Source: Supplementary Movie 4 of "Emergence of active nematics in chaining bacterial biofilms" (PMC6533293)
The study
The authors grow Bacillus subtilis that stays attached end to end in chains after division, on a flat agar surface, and use time-lapse fluorescence imaging and simulations to ask how mechanical forces relate to the arrangement of cells in a growing biofilm.

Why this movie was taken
It is a closer view of the edge of one growing biofilm. The strain is not stated for this movie; it is most likely BAK47, laboratory strain 168 carrying Pveg-sfGFP, as in the companion movies (1.5% agar, 21 °C, also not restated here). Grey level is GFP fluorescence from the cells themselves; it is not a reporter of stress or of a cell state. Single panel, stereomicroscope, no cover glass. The printed clock, read as h:min:s, runs from 00:00:00 to 04:35:00 over 56 frames, about 5 min per frame (the methods give 15 min as the general interval). Clock zero is the start of this clip, not seeding. No scale bar.

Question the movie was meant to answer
How are the cell chains at the biofilm edge arranged, and how do their arrangement and the outline of the edge change, if at all, as the biofilm grows?

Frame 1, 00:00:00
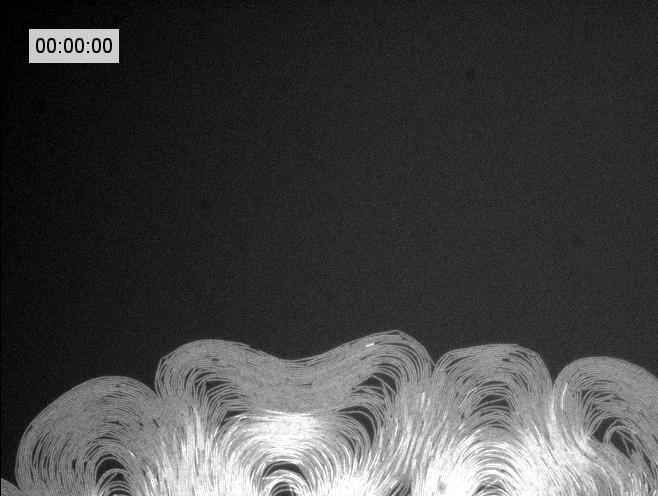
The edge of this *Bacillus subtilis* biofilm is built from long chains of rod-shaped cells, which elongate along their own axis, divide, and stay joined because the septal wall between daughters is not cut. In other work, this reflects low autolysin activity in non-motile cells. Every cell in a chain adds length, so a chain held by its neighbours and by friction with the agar comes under compression and, being slender, should bend or buckle. The movie asks whether such forces shape the edge; GFP here shows only where cells are.

The edge is already strongly folded. Chains pack side by side into bundles that run parallel to the outline, arch over each rounded lobe, and turn inward at the clefts, where bundles from neighbouring lobes press together. Few chain ends point outward. Dark pockets lie under the arches, probably bare agar where bent chains have separated instead of following the tightest curve. The interior is brighter, most likely because cells are stacked in more than one layer, while the dimmer rim, with chains individually resolved, is probably a monolayer. The broad central lobe dips in the middle, and its whole outer bundle follows the dip, as expected if it is starting to buckle; later frames must test that.

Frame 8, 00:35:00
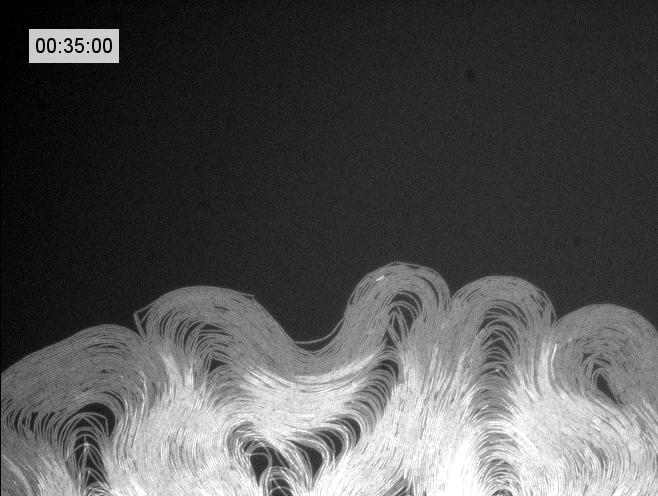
The central bundle is buckling further, as the earlier note expected. Its crests advanced three to five times as far as the trough between them, so a shallow dip became a deep bend and the chains spanning it grew much longer without their crests moving far apart. Growth along axially confined chains would produce this: the added length has to go sideways, and open agar offers the least resistance. Faster growth at better-fed crests could contribute, but the whole bundle bends together. A bright cell stays near the right crest throughout, suggesting that the bundle is carried outward rather than chains streaming around the bend.

The neighbouring lobes also advance, pockets lengthen beneath the arches, and others open behind the trough where inner chains separate. From about 25 min, a few outermost chains lift away from the trough and bridge it, probably because their bending stiffness resists the tightening curve and adhesion to neighbours is weak.

The brighter interior also spreads outward into the central bundle, with streaks along its chains, and the dim rim beneath the trough thins by about a third. The border is a sharp step, almost twice the rim's brightness, so a second cell layer is probably advancing over the first.

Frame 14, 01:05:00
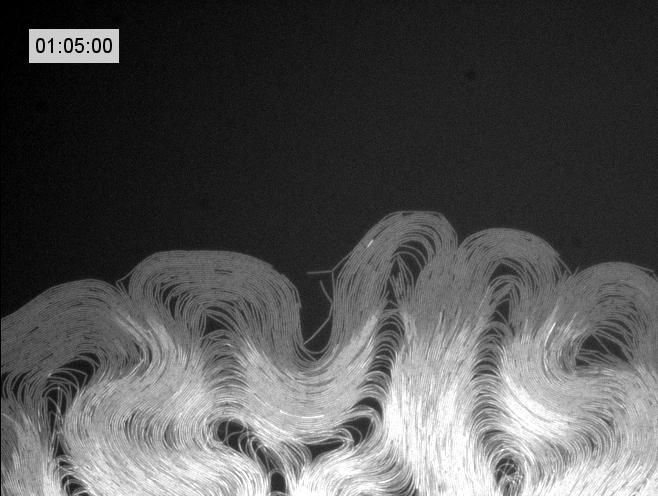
The central fold has gone from a shallow bend to a near-cleft. Its crests keep advancing while the packed trough now sinks slightly, and the two flanks converge into a narrow U. Growing chains confined on both sides would do this, adding length mainly to the flanks; faster growth at the crests alone would not push the trough backward. Once the walls meet, mutual contact should probably limit further closure. The bright cell now lies on the flank, farther behind the advancing crest, so chain also lengthens or shifts between the cell and the crest.

Deeper bundles fold too. Beneath the junction of the two leftmost lobes, chains bend into a sharper S, and pockets behind the trough shrink as surrounding bundles press in. Beneath the far-right arch, a gap opens instead, crossed by loosened chains.

At about 50 min, an outer chain bows away from the right flank of the cleft; by 55 min two free ends face each other there, so the bent chain has probably snapped or come apart at a joint between cells. The chain bridging the base stays in place and swings steeper as the walls converge.

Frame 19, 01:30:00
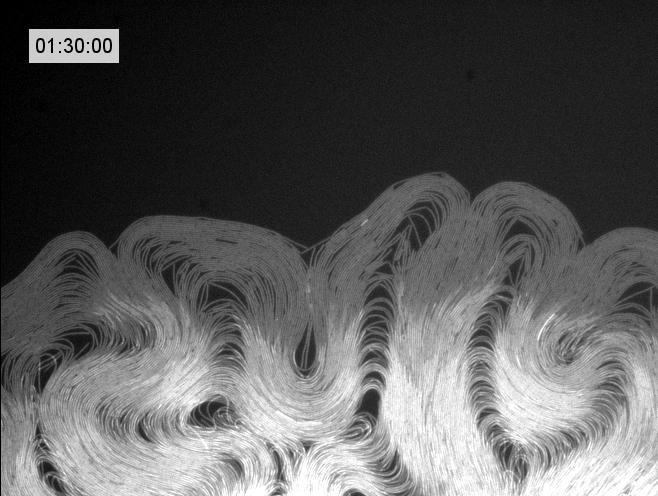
The central fold closes into a seam, turning open edge into interior. The left lobe broadens toward it and the right flank leans in; by about 01:20 their walls touch near the mouth, trapping a teardrop of probably bare agar crossed by one or two caught chains. The pocket then holds its size, while its base sinks inward about half as far as the crests advance. Continued chain growth would press the flanks together and drive the base back, but chains there resist the tightest bend, so contact starts above it. A few thin chains now bridge the notch left at the mouth, and the earlier free ends are no longer distinguishable. Small bright spots on the seam could be cells pushed over one another.

Folding continues elsewhere. The leftmost lobe narrows and steepens, and from about 01:10 a gap opens under its arch as inner chains separate. The earlier gap at far right shrinks as surrounding bundles curl into a tight hook, while another opens nearer that crest. The bright cell again advances less than its crest, supporting lengthening or sliding between them.

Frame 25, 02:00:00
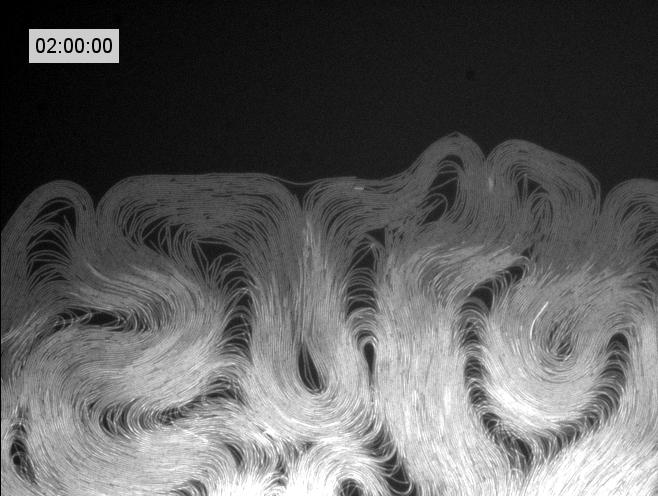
The closed fold is now buried, and the edge is starting the next one. Flanks on both sides lengthen outward, so the seam grows from its mouth, while its base keeps sinking inward by over a third of the distance the crests advance. Growing flanks therefore seem to push both ways, as chains under compression would. The teardrop persists, leaning slightly, probably because chains there resist tighter bending. The right flank swings from a steep slope to nearly flat, carrying the bright cell round with it, and by 02:00 a new concave bend separates that shoulder from the narrowing right crest. This repeats the earlier buckling at smaller scale, as growth under renewed confinement would predict. One thin chain spans the mouth from about 01:40, sagging between the lobes.

Bright streaks spread outward along the seam, especially on its right flank, as fingers of the brighter zone reaching ahead into the rim. This fits an upper layer advancing along the aligned flanks, though GFP alone cannot prove it. Beneath the right crest, a formerly straight bundle bends sideways from about 01:45 into an S, breaking up the long pocket there. Deeper, the pockets beside and left of the fold's base are pressed into slits.

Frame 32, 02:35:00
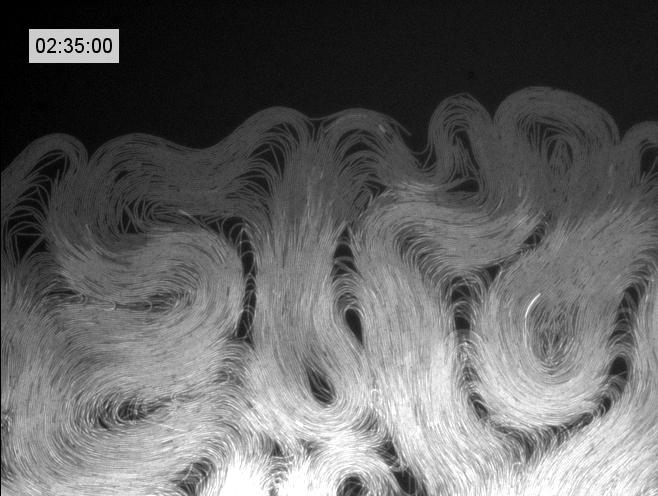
The edge is buckling again on both sides of the buried seam. The broad, nearly flat lobe on its left becomes wavy: a dip is visible by about 02:20 and deepens, its trough advancing less than the crests beside it. On the right, the shoulder bulges into a rounded lobe, and the bend beyond it tightens into a narrow notch while the neighbouring crest stands upright. As chains keep lengthening, each long arc probably becomes unstable in turn, breaking into smaller folds. Gaps open beneath the new crests where inner chains separate.

A chain end, already lying along the shoulder at 02:00 and probably part of the chain spanning the mouth, now projects as the edge curves away, fitting bending stiffness with weak lateral adhesion rather than fresh breakage.

The seam's flanks merge into one straight bundle. The streaks along it stand out less mainly because the flanks behind them brighten to match, as the proposed upper layer broadens from fingers into a continuous sheet. Deeper slits close further, yet the teardrop persists and a pocket beside it widens, so compaction is uneven.

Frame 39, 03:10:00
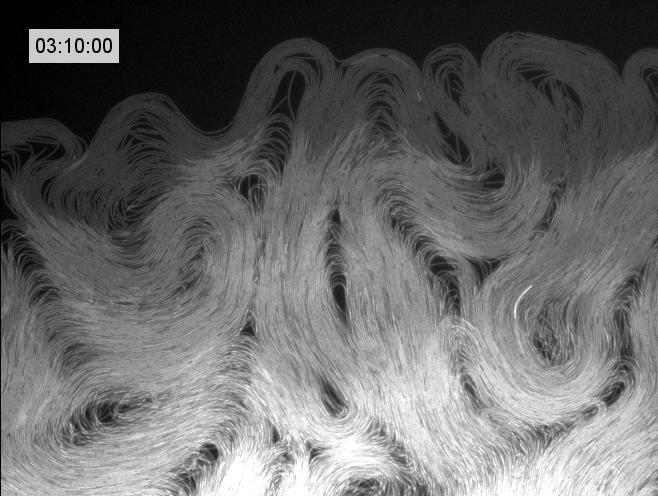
The edge closes a second fold. The narrow notch beside the shoulder shrinks to a slit by 02:50 and is shut at its mouth by 03:00, again trapping probably bare agar. The bright cell, carried round the shoulder, now lies on this seam's wall, and the projecting chain end is lost as the walls meet. Left of the first seam, the new dip deepens fast: the taller crest rises several times farther than the trough. As before, growing chains seem to shed their extra length mainly along the flanks.

Inner chains separate beneath that crest, leaving a large gap crossed by a few loose chains. Farther back, the long slit left of the first seam is nearly pressed shut, the teardrop narrows as its base sinks deeper, and the pocket beside it, widening earlier, now narrows too.

The ragged front of the brighter zone continues outward along both sides of the first seam and into the bundles behind the new dip, keeping pace with the edge. Deeper in, a still brighter tongue creeps over the gap beside the right whorl, perhaps a third layer. Denser packing could also contribute.

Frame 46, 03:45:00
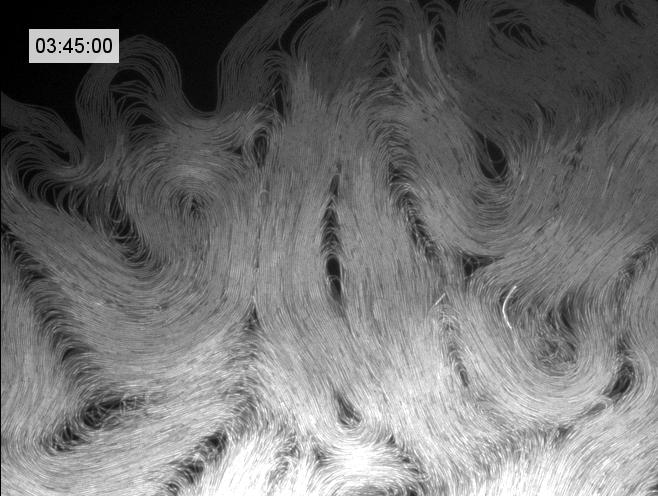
The edge is now close to sealing a third fold, to the left of the first seam. Growing chains lengthen the flanks, so the left lobe rises into a steep, rounded finger while its neighbour's crest leaves the field. The open space between them narrows from a broad dip to a U. The trough creeps outward only slightly, and its base stays broad, probably because tight bending is costly. Beneath the finger, inner chains separate into a wide gap. Farther back, one bundle coils into a tighter whorl while chains beside it loosen, so compaction and tearing apart occur side by side.

The brighter zone keeps spreading outward behind the edge, and long bright streaks run ahead of it, aligned with the chains around them. This strengthens the case for an upper layer, perhaps guided by the chains below. The shoulder's bright cell hardly advances while the edge ahead moves out of view, again suggesting that much of the added length lies between them. The long slit right of the first seam is pressed thinner, yet the one in the middle persists.

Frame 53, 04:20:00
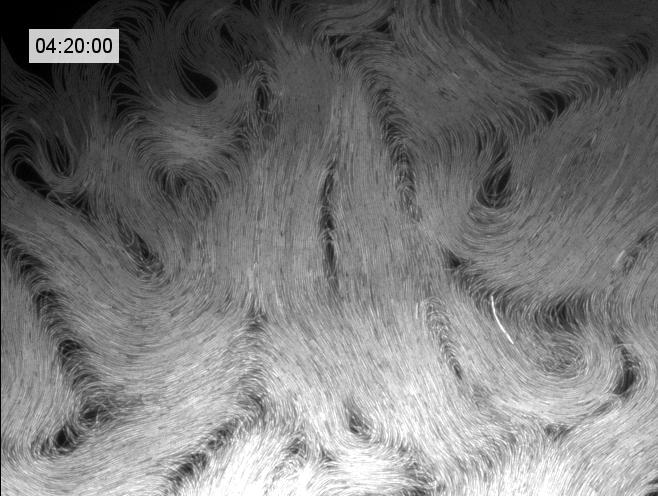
The edge has now sealed its third fold. The finger left of the first seam leans across the U, and by about 04:05 its flank touches the neighbouring lobe at the mouth; a seam then grows below, leaving a curved pocket of probably bare agar. Two thin chains already crossed the U at 03:55 and stay caught inside. As in the first fold, the walls meet before the broad base closes, which fits chains resisting tight bending.

Buckling also continues well behind the edge. In the right-hand bundle, small gaps that were just visible at 03:45 open from about 03:50 into a band of sharply bent chains. Growth there is probably confined by its surroundings, so bundles can fold away from open agar. Bright streaks spread along the bundle outside this band, again compatible with an upper layer. The slit right of the first seam extends outward while its inner end closes, and the middle slit's oval opening is squeezed thin.

Near the right whorl, a bright curved segment straightens, rotates and lengthens by roughly a tenth, consistent with slow growth and realignment. It is long enough to be several linked cells. A brighter tongue advances between the slits, still compatible with an upper layer.

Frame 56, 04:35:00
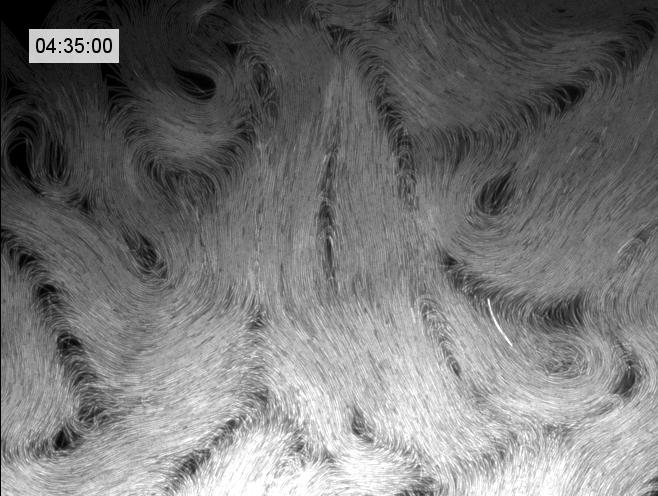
The last sealed fold is now being absorbed into the interior. The finger leans further over it, so the pocket shortens and tilts, and the thin chains caught inside it swing round with its walls. The bundle cupping its base keeps its broad curve while chains fan apart beneath, again as expected if bending is costly. At far left, the hairpin beside the hollow arch is squeezed narrower.

Behind the edge, the right-hand kinks join into one longer, sharper band with chains turning abruptly across it. Buckling is probably spreading from bundle to bundle through contact. Loose chains increasingly cross the middle slit, and the deep lower-left pockets partly fill. The bright segment barely moves, so motion is greatest toward the edge. The first fold's teardrop survives only as a remnant, about a fifth of its area at closure.

Over the clip, three folds formed and closed in turn, leaving a rim of lobes backed by seams and trapped pockets. This fits growth-driven buckling, though GFP does not measure force. Most of the edge has now left the field.

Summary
The *Bacillus subtilis* edge grows by lengthening chains that stay joined after division. Because neighbours and friction with the agar probably confine the chains along their length, the added length goes sideways, and whole bundles bend together. At 00:00 the edge is already lobed, with a shallow dip in its central bundle. By 01:05 that dip is a deep U; its crests advance, while the trough moves outward a little until about 00:35 and then sinks inward. Its flanks touch by about 01:20, turning open edge into interior and trapping a pocket whose base keeps sinking. The lengthened edge then folds again on both sides: a notch to the right closes by 03:00, and a dip to the left, visible by 02:20, is sealed by about 04:05. Walls often meet before the base closes, as expected if chains resist tight bending. Behind the rim, bundles coil, press pockets into slits and, from about 03:50, kink well behind the edge. Throughout, a sharply bordered brighter zone, probably a second cell layer, follows the edge outward.

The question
The movie answers this clearly for arrangement and outline. Chains run mostly parallel to the outline, arch over lobes and turn inward at clefts (00:00:00); few ends point outward. The outline does not smooth as the biofilm grows. It advances, folds, seals the folds and folds again (01:05:00, 02:35:00, 03:45:00), leaving seams and pockets inside (04:35:00). Former edge bundles thus become aligned flanks, whorls and sharp bends. In other *B. subtilis* colonies, single-layer bundles of chains also fold into loops at the edge (PMC4403855). On mechanism the answer is partial. Coordinated bending, repetition and the backward-moving first trough fit compressive buckling better than faster growth at the crests alone; the study's simulated growing rods also buckle into lobes, and its non-chaining colony lacks arched bundles. Still, no force is measured here, uneven growth could contribute, one region was followed, and most of the edge leaves the field before the end.

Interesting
1. Trapped pockets have different fates: the first fold's pocket holds its size for about an hour after closure, then shrinks to about a fifth by 04:35, while others become slits or are crossed by loose chains. Such gaps might carry liquid or matrix. Their slow closure is clear, but that role is speculative. Adding a dye tracer and labelling matrix would test it.

2. The bright segment in the right whorl can be followed from 00:00. Its brighter part lengthens by roughly half to four-fifths between 01:00 and 02:00, but only by about a third more in the next two and a half hours, as the edge moves away. Elongation may slow as chains become interior, perhaps because nutrients run low or neighbours press on them. Low to moderate confidence; it is one landmark whose ends fade at times. Tracking many sparse labels at different nutrient levels would test it.

3. The brighter zone is almost twice as bright as the rim and its front has streaks aligned with the chains around them, reaching ahead along the first seam. A second layer may be guided by chains beneath it, and closed folds may help it advance. Moderate confidence for a second layer, since the non-chaining colony shows similar steps where cells stack; low confidence for guidance by folds, because the front also advances away from seams. Confocal sections with sparse two-colour labelling would separate these.

